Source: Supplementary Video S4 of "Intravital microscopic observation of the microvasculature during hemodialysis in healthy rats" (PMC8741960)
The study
The authors built a miniature dialyzer for rats and film blood flow in a surgically exposed hind-limb muscle (extensor digitorum longus, EDL) of healthy, isoflurane-anaesthetised male Wistar Kyoto rats. The same fields are filmed at baseline, sham, and 1 h and 2 h of dialysis.

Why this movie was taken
It is the 1 h sham time point, when blood is pumped through an extracorporeal bypass shunt instead of the dialyzer. The muscle is trans-illuminated and filmed through a 450/20 nm filter to enhance red blood cells; there is no fluorescent label. The paper calls this an inverse video, so blood, which absorbs this light, should appear bright. Single panel, one field of 233 x 373 µm (about 0.31 µm per pixel if uncropped). Original recordings were 60 s at 30 frames per second; this file has 454 frames, and its real duration is not stated. No clock or scale bar is visible.

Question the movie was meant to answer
Which microvessels in this field carry moving red blood cells at this stage, and how does the flow look?

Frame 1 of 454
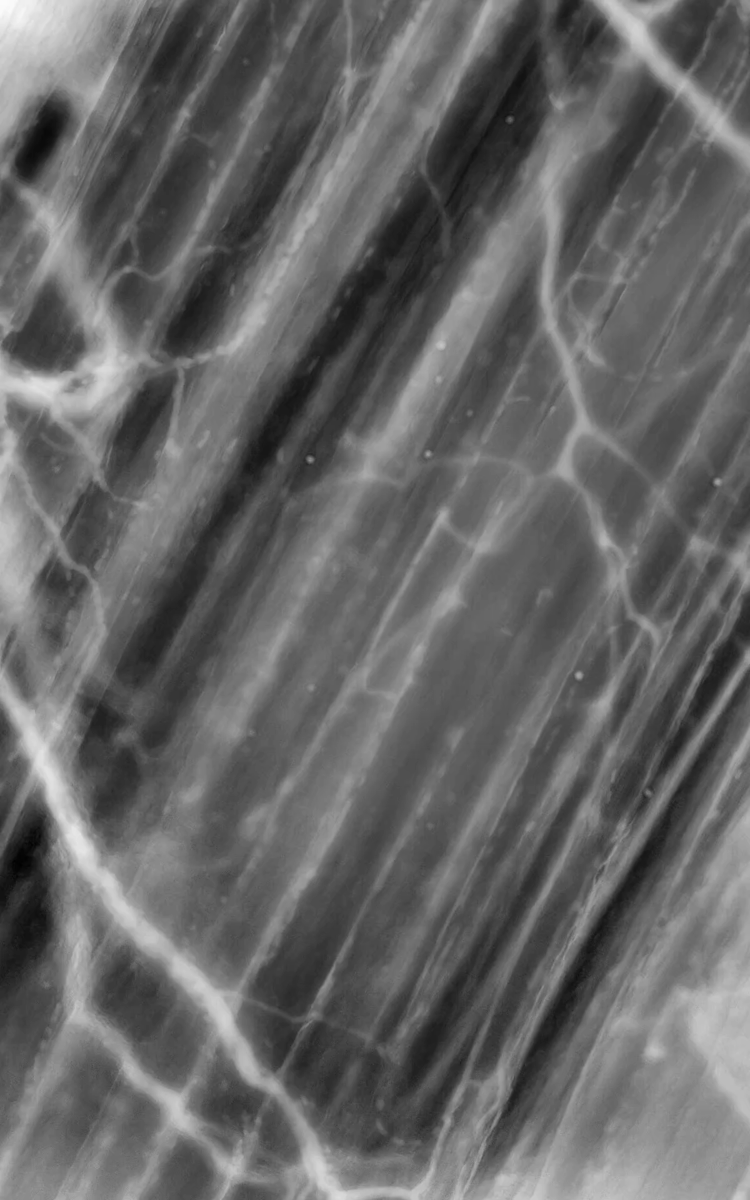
The rat EDL is a fast, mostly glycolytic muscle fed by a microvascular tree: arterioles branch across the fibres into capillaries running alongside them, and venules collect the blood. Arteriolar smooth muscle sets how much blood enters each group of capillaries, and red cells pass through these in single file, unloading oxygen across the thin endothelium. Haemoglobin absorbs the 450 nm light, so in this inverted video red cells brighten the vessels they fill.

The sham shunt exposes blood to extracorporeal tubing without a dialyzer, so this recording asks how well perfusion holds up under surgery, anaesthesia and the bypass alone.

At this moment the network is well supplied with red cells. Wide vessels crossing the fibres are continuously filled, a finer branching vessel divides between the fibres, and many capillaries follow the fibre axis. Some capillaries contain beaded rows or separate elongated bodies, probably individual red cells separated by plasma, while one wider vessel joining the bright junction has a ragged, segmented column, perhaps red cells packed closely. Capillaries without red cells would be nearly invisible, so the dark stretches need not lack vessels. A still cannot separate flowing from stalled cells, nor arterioles from venules; the direction of flow will decide that.

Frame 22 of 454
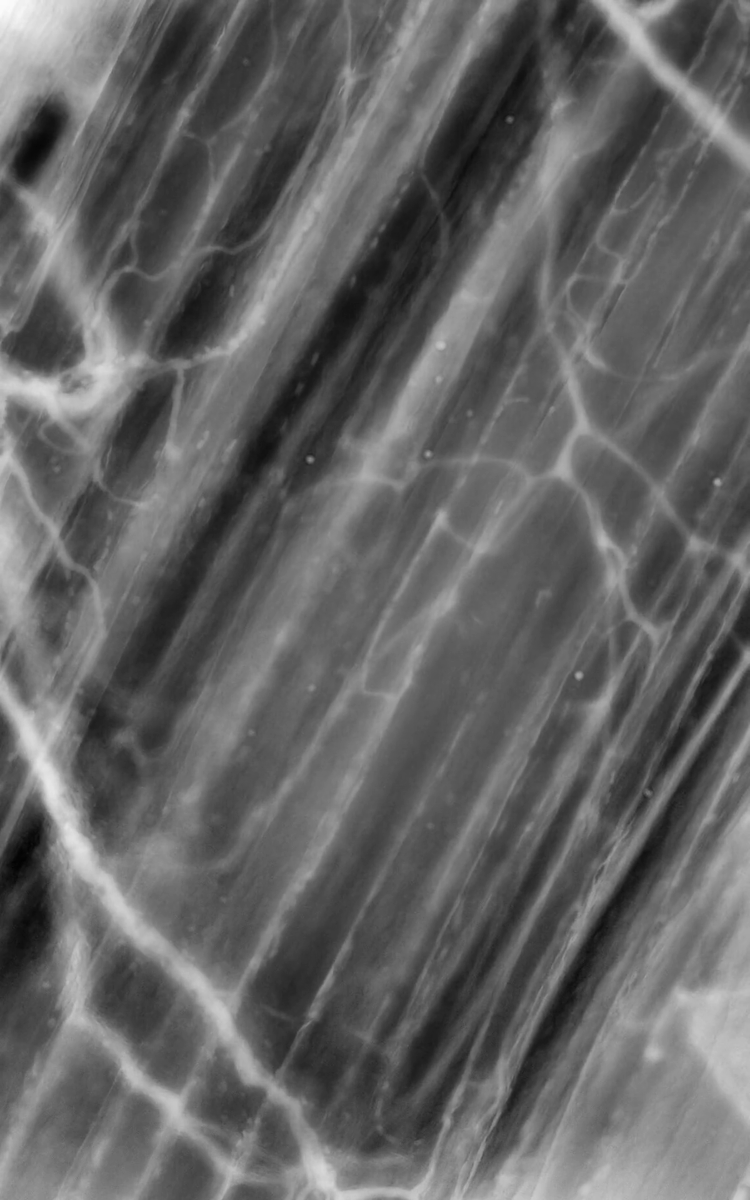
Red cells are moving through the capillaries here, and each capillary receives them unevenly. The rows of separate cells along the fibres change spacing from frame to frame, which stalled cells would not do. A thin cross-connection carries a broken line of cells into the wide lower vessel, shortening, refilling and fading as they pass, and a fibre-aligned capillary delivers cells to the same vessel from the side of the finer branching vessel. A wide vessel that receives capillaries is a venule. Loops and short links between fibres elsewhere brighten as cells enter them. These vessels were open all along; their visibility reports red-cell traffic. At each bifurcation, cells probably divide unequally from plasma, so small branches receive bursts of cells separated by plasma gaps.

The upper stem of the branching vessel stays well filled for most of the interval, then looks thinner and fainter by the last frame. A change within a few frames is probably too fast for smooth-muscle constriction, so a passing cell-poor stretch of blood is more likely. The widest vessels stay full and keep their calibre.

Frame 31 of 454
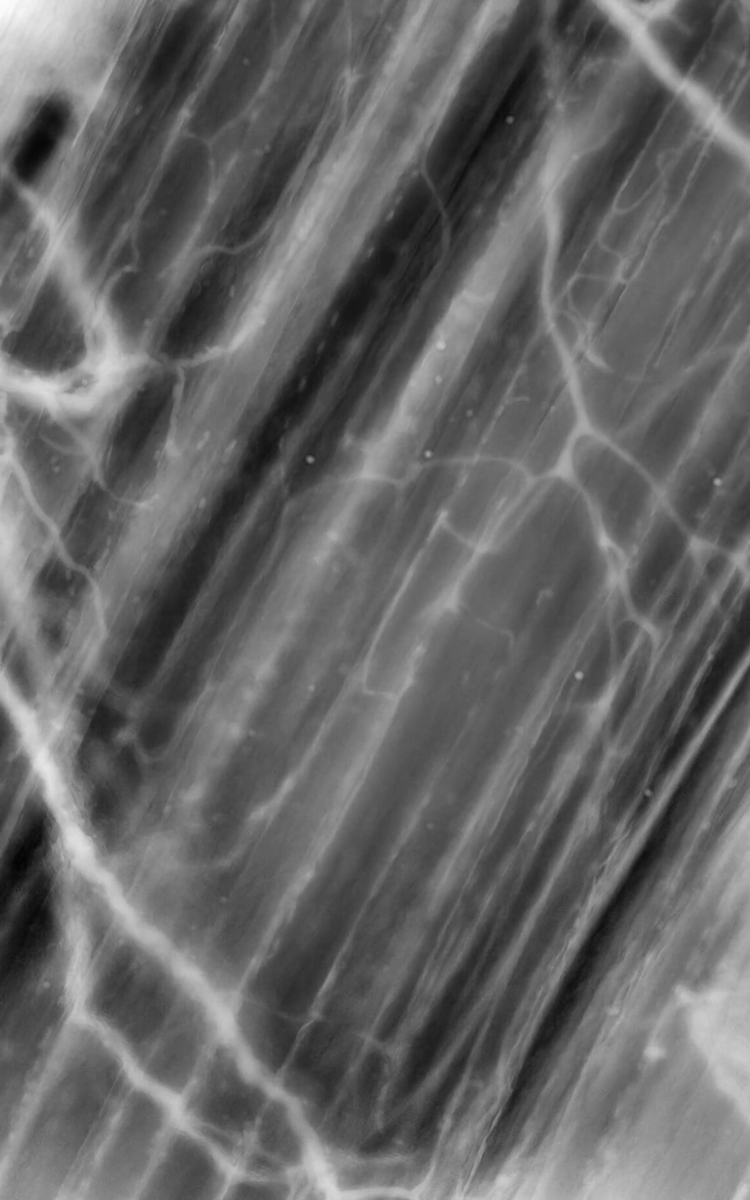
Blood runs down the stem of the finer branching vessel and divides into its daughters, so this vessel is a terminal arteriole feeding the capillary bed. At the start, the stem holds only a thin, faint stream of cells while the junction and daughters are still filled. A well-filled column then advances down the stem to the fork within about four frames; the daughters pale as it arrives, then refill outward from the junction. This sequence resolves the flow direction and supports the reading of a cell-poor stretch carried by the stream. Local constriction would more likely stay in place. The plasma-rich blood probably left an upstream fork where cells divided unequally, though that fork is not identified.

The same pale stretch can be followed beyond the fork: it turns into a branch that runs down between the central fibres and moves toward the hooked capillary. Behind it the arteriole stays full. A faint cross-link between central fibres becomes visible as cells enter it, so capillary supply remains intermittent. The lower venule remains filled.

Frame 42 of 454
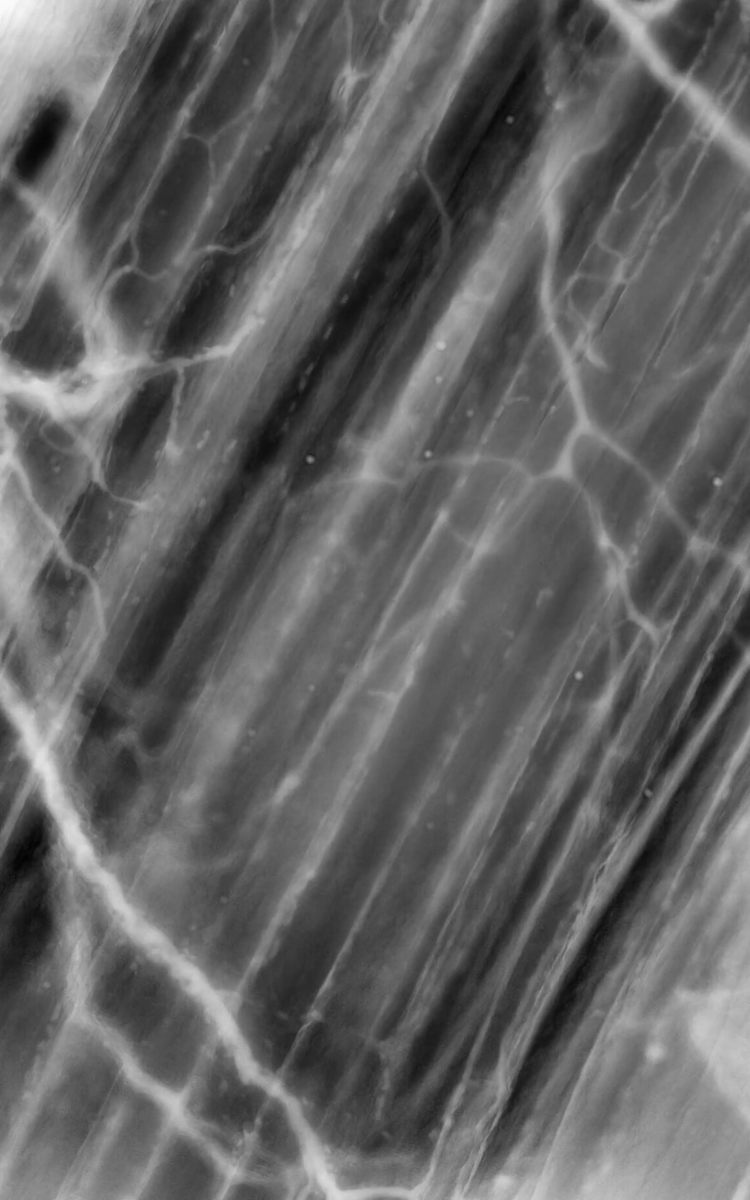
Red cells keep feeding the bed through the arteriole, which stays filled from stem to daughters, so the cell-poor stretch was transient. That stretch has now reached the hooked capillary between the central fibres: its bottom link and bend empty late in the interval while its long limb still holds cells. The gap therefore took about twenty frames to go from the arteriolar stem into a single capillary, which ties the hook to this arteriole. The faint cross-link nearby also loses most of its visible cells, while neighbouring fibre-aligned capillaries still carry them. Plasma may still flow through the faded links.

Capillary cells continue down the fibres toward the wide lower venule. Near it, a dense cluster of red cells seems to shift toward a faint curved segment leading to this vessel, then fades before another appears behind it, which fits drainage.

The venule's column turns from smooth-edged to lumpy and scalloped at similar width. Its red cells keep nearly the same speed, so slower flow is not the reason here; many capillaries sharpen at the same time as brief defocus ends. Wall constriction is unlikely.

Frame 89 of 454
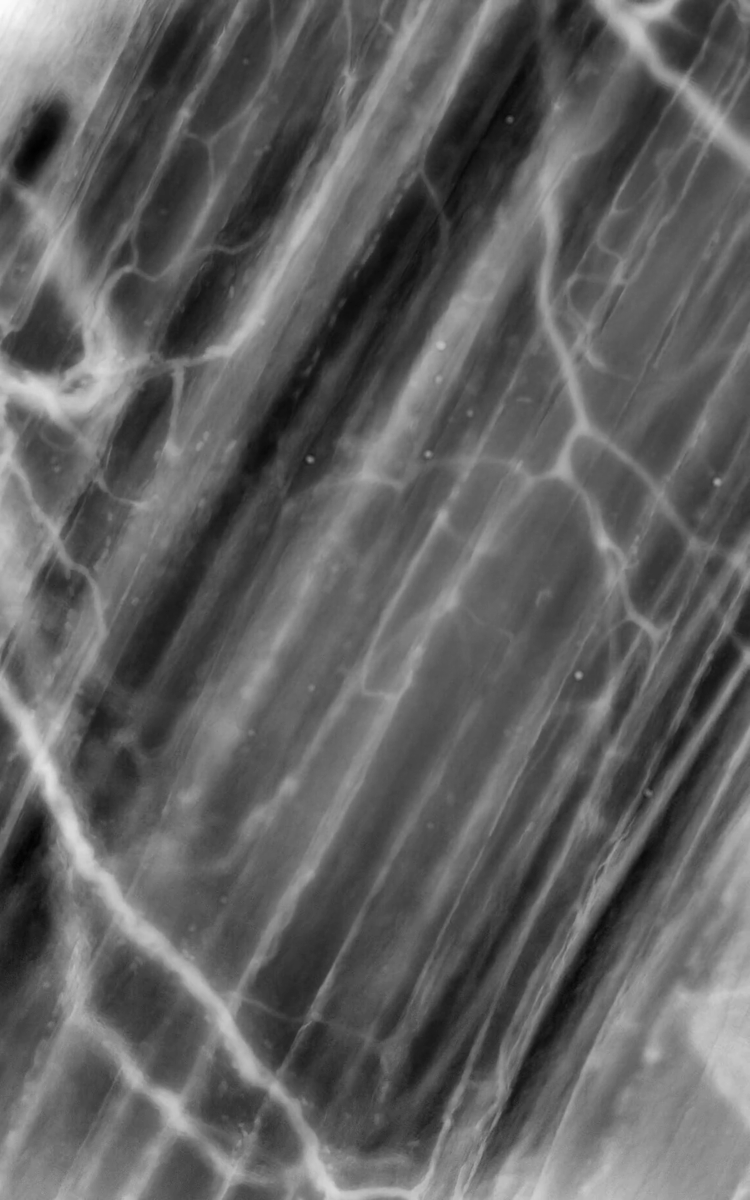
Red-cell supply here fluctuates over tens of frames while the same vessels stay in use. The terminal arteriole remains filled at steady calibre, so the swings downstream probably arise from uneven cell division at capillary forks rather than arteriolar tone. In the hooked capillary the pale stretch climbs the long limb from the bottom bend to the top, with red cells following behind it. Cells therefore enter through the bottom link, run up the limb against the direction of the branch that feeds it, and leave by the upper link. The cross-connection at the lower venule turns from scattered fragments into a continuous line, breaks up and fills again, so its gaps are plasma-rich intervals, not closure.

Above the venule, the dense cluster slides toward the curved segment, stretches and fades, and further clusters follow, as repeated drainage would.

The venule's scalloped column becomes smoother at similar width while its cells speed up only slightly. The beaded vessel joining the upper-left junction turns into a more continuous stream without moving faster, and its cells run toward that junction. Cell packing therefore probably shapes these contours as much as speed does.

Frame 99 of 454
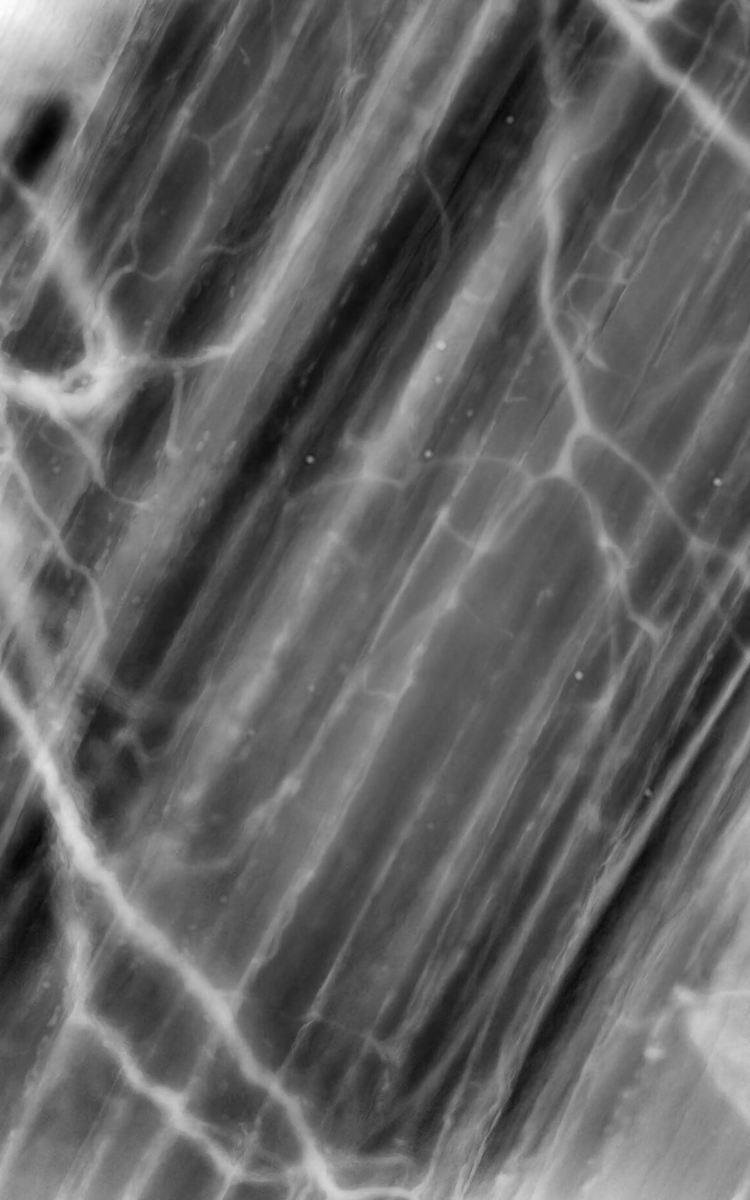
The capillary bed is again redistributing red cells among vessels that stay in use, while its feeding arteriole remains filled at the same calibre from stem to daughters. The hooked capillary between the central fibres keeps its cells for about half the interval, then empties at its lower bend, leaving the short bottom link faintly visible. Meanwhile, the link at its upper end is clearly filled. The two lie in series: cells climb the long limb and leave through the upper link, so a new plasma gap can empty the bottom while cells from the earlier supply still fill the top. No switch between rival routes is needed.

Red cells also move faster than before in several capillaries, by up to about half. The cross-connection beside the venule fades late to scattered traces, another cell-poor spell, whereas the fibre-aligned capillary meeting the venule next to it stays filled. A dense cluster again stretches toward the curved segment and is replaced from behind, continuing the pulsed drainage. The venule remains full, with no sign of stasis; fine contours blur late with focus, so its smoothness says little here.

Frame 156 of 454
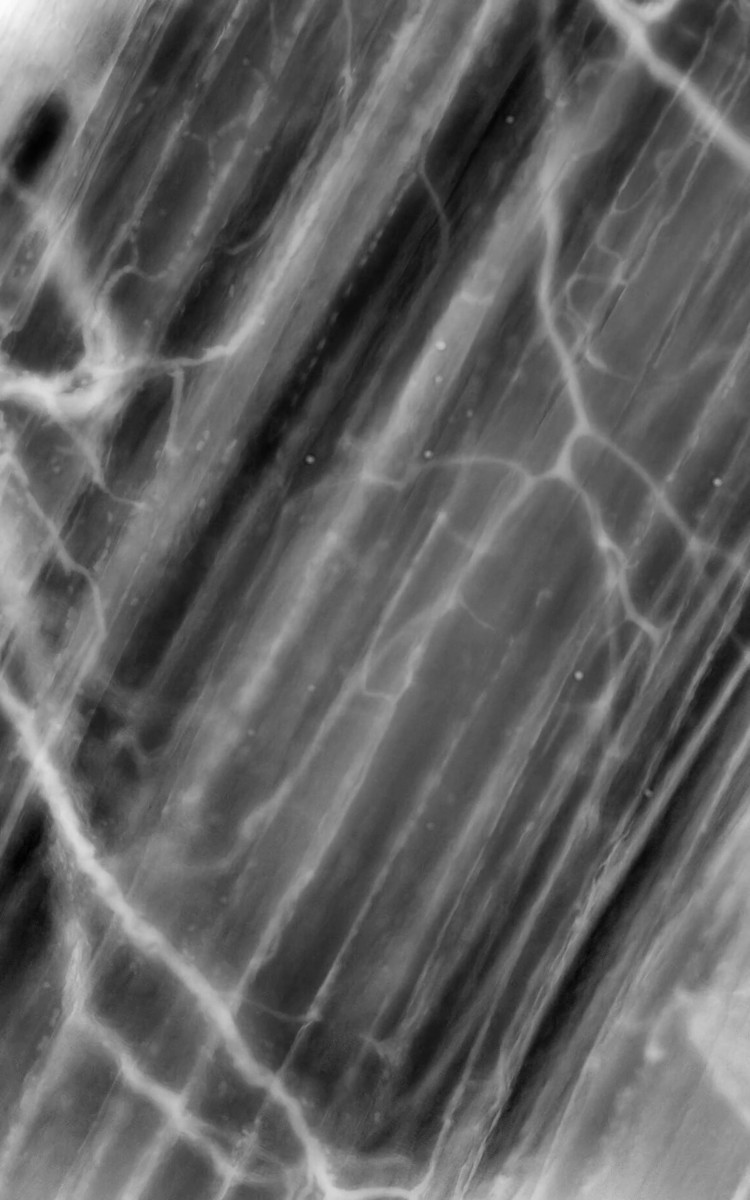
Red cells have moved back into the hooked capillary between the central fibres. A plasma gap climbs its long limb early, cells refill the limb behind it, and the hook remains outlined, while the upper link downstream is only faint by the end. This order fits one stream carrying gaps and cells through limb and link in turn. A short side branch nearby also gains a faint thread of cells, carried away from the feeding branch.

Upstream, the arteriole keeps its calibre, and its sideways daughter changes from a thin, uneven stream to a more continuous one, so changing cell distribution remains likelier than altered tone.

Dense packets move and stretch toward the lower venule, while its cross-connection fades and refills. The venule's column becomes lumpy again late on without clear narrowing; its cells have barely slowed, and finer detail returns after the blur, so focus explains part of this. Within the column a dark body creeps in the flow direction, more than twenty times slower than the red cells. It is probably a leukocyte rolling on the wall, since it lacks haemoglobin and rolling cells are defined by moving slower than the red cells around them (PMC4010495).

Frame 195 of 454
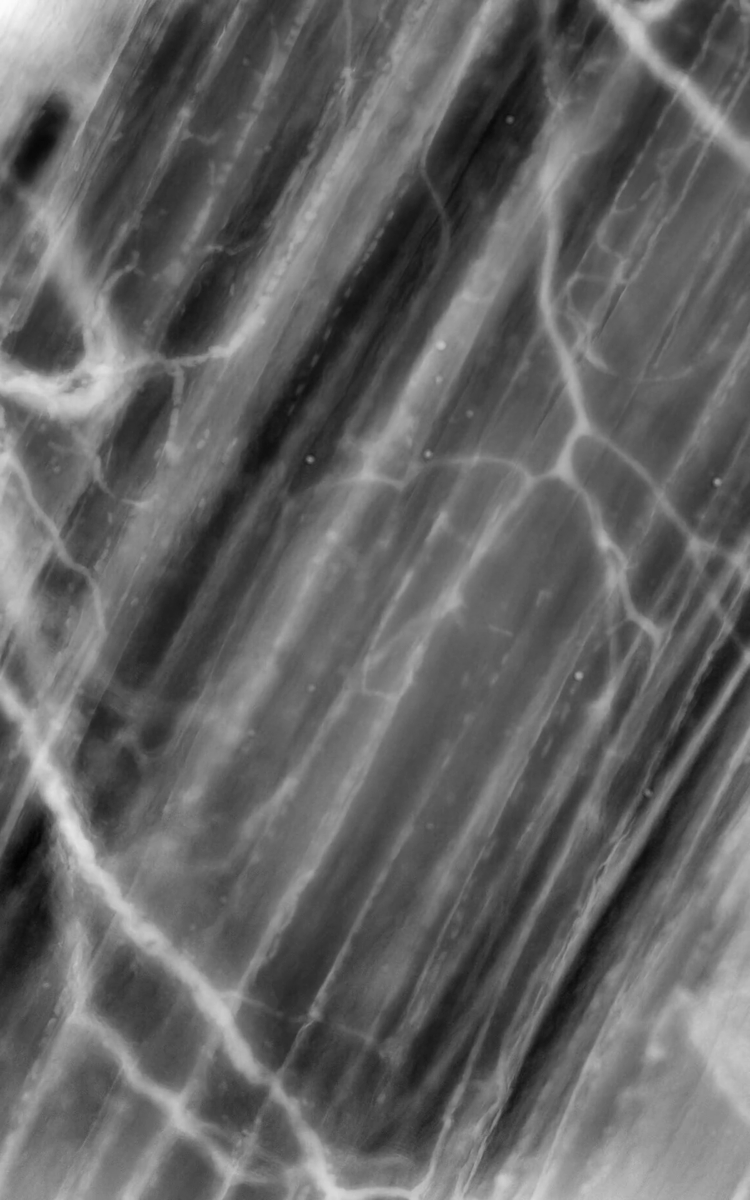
Red-cell flow slows across the network in this interval. Cells in the fibre-aligned capillaries and in the lower venule drop to roughly half their earlier speed, and those in the upper-left capillaries fall likewise. The field stays in steady focus, so the returning beads in the upper-left vessel and the lumps in the venular column fit slower flow. The arteriole stays full at nearly constant calibre, so reduced drive from farther upstream is likelier than constriction here, though this movie cannot locate the cause.

A long plasma gap enters the hooked capillary through its bottom link and climbs the long limb, which changes from a continuous outline to a broken row of cells. The short side thread is reduced to a small isolated segment, and a branch of the arteriole's outer daughter, barely visible before, now carries cells.

Toward the venule, the well-filled capillary and its curved segment fade early; a fresh dense cluster then enters and is largely gone by the end. The cross-connection refills and finishes as a broken line. The slow dark body in the venule continues downstream, still far slower than the red cells, which favours a rolling leukocyte over a fold in the column.

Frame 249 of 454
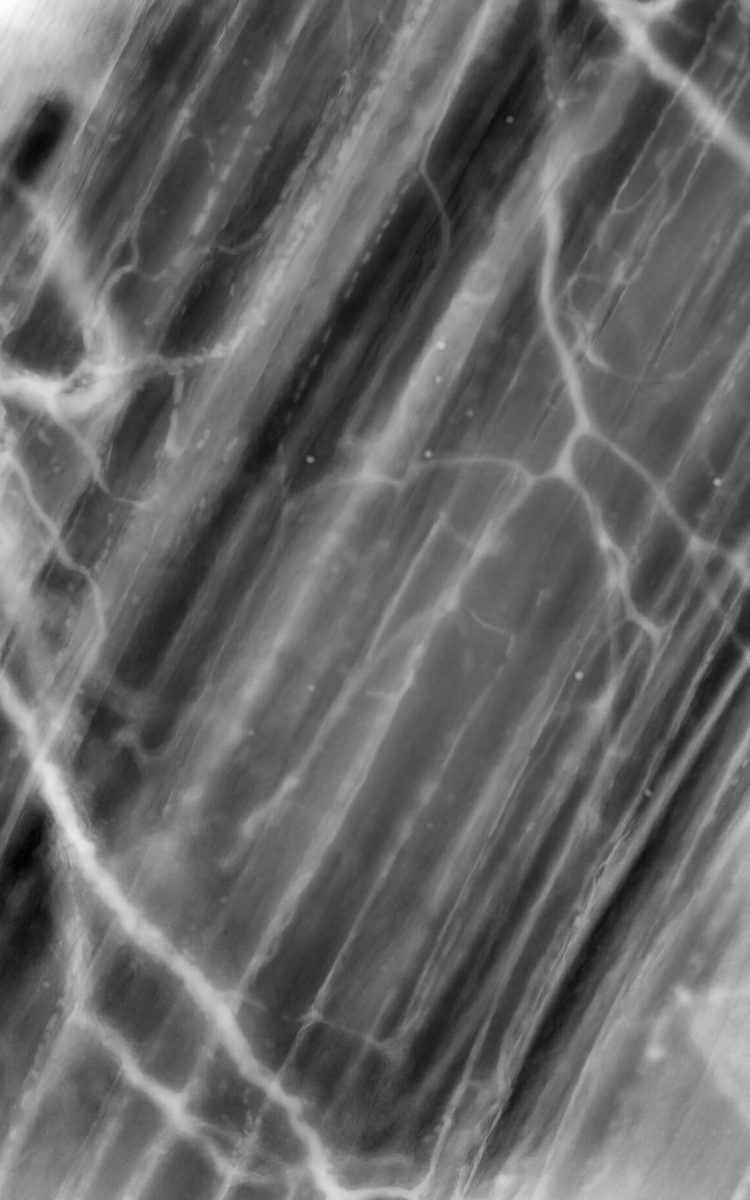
Flow stays slow through this interval, with capillary and venular red cells still at about half their opening speed, while the arteriole remains filled at similar calibre. The slower transit makes the hooked capillary easy to read. The long plasma gap reaches the top of its limb and passes into the upper link, which empties and then refills behind it; the limb meanwhile fills to a continuous outline. Late on, a new gap passes through the bottom link and begins up the limb, while the upper link still carries cells that went ahead. The apparent exchange between limb and link is therefore a delay along one path, not competition between two routes. The short side thread, down to one segment before, refills mid-interval and still carries cells.

Dense packets keep moving toward the lower venule, and its cross-connection fades and then partly refills. The venule's column smooths at similar width although its speed has not recovered, and the upper-left vessel stays beaded, so cell packing varies locally as well as speed. The slow dark body is still moving downstream within the venule, as a leukocyte rolling on the wall would.

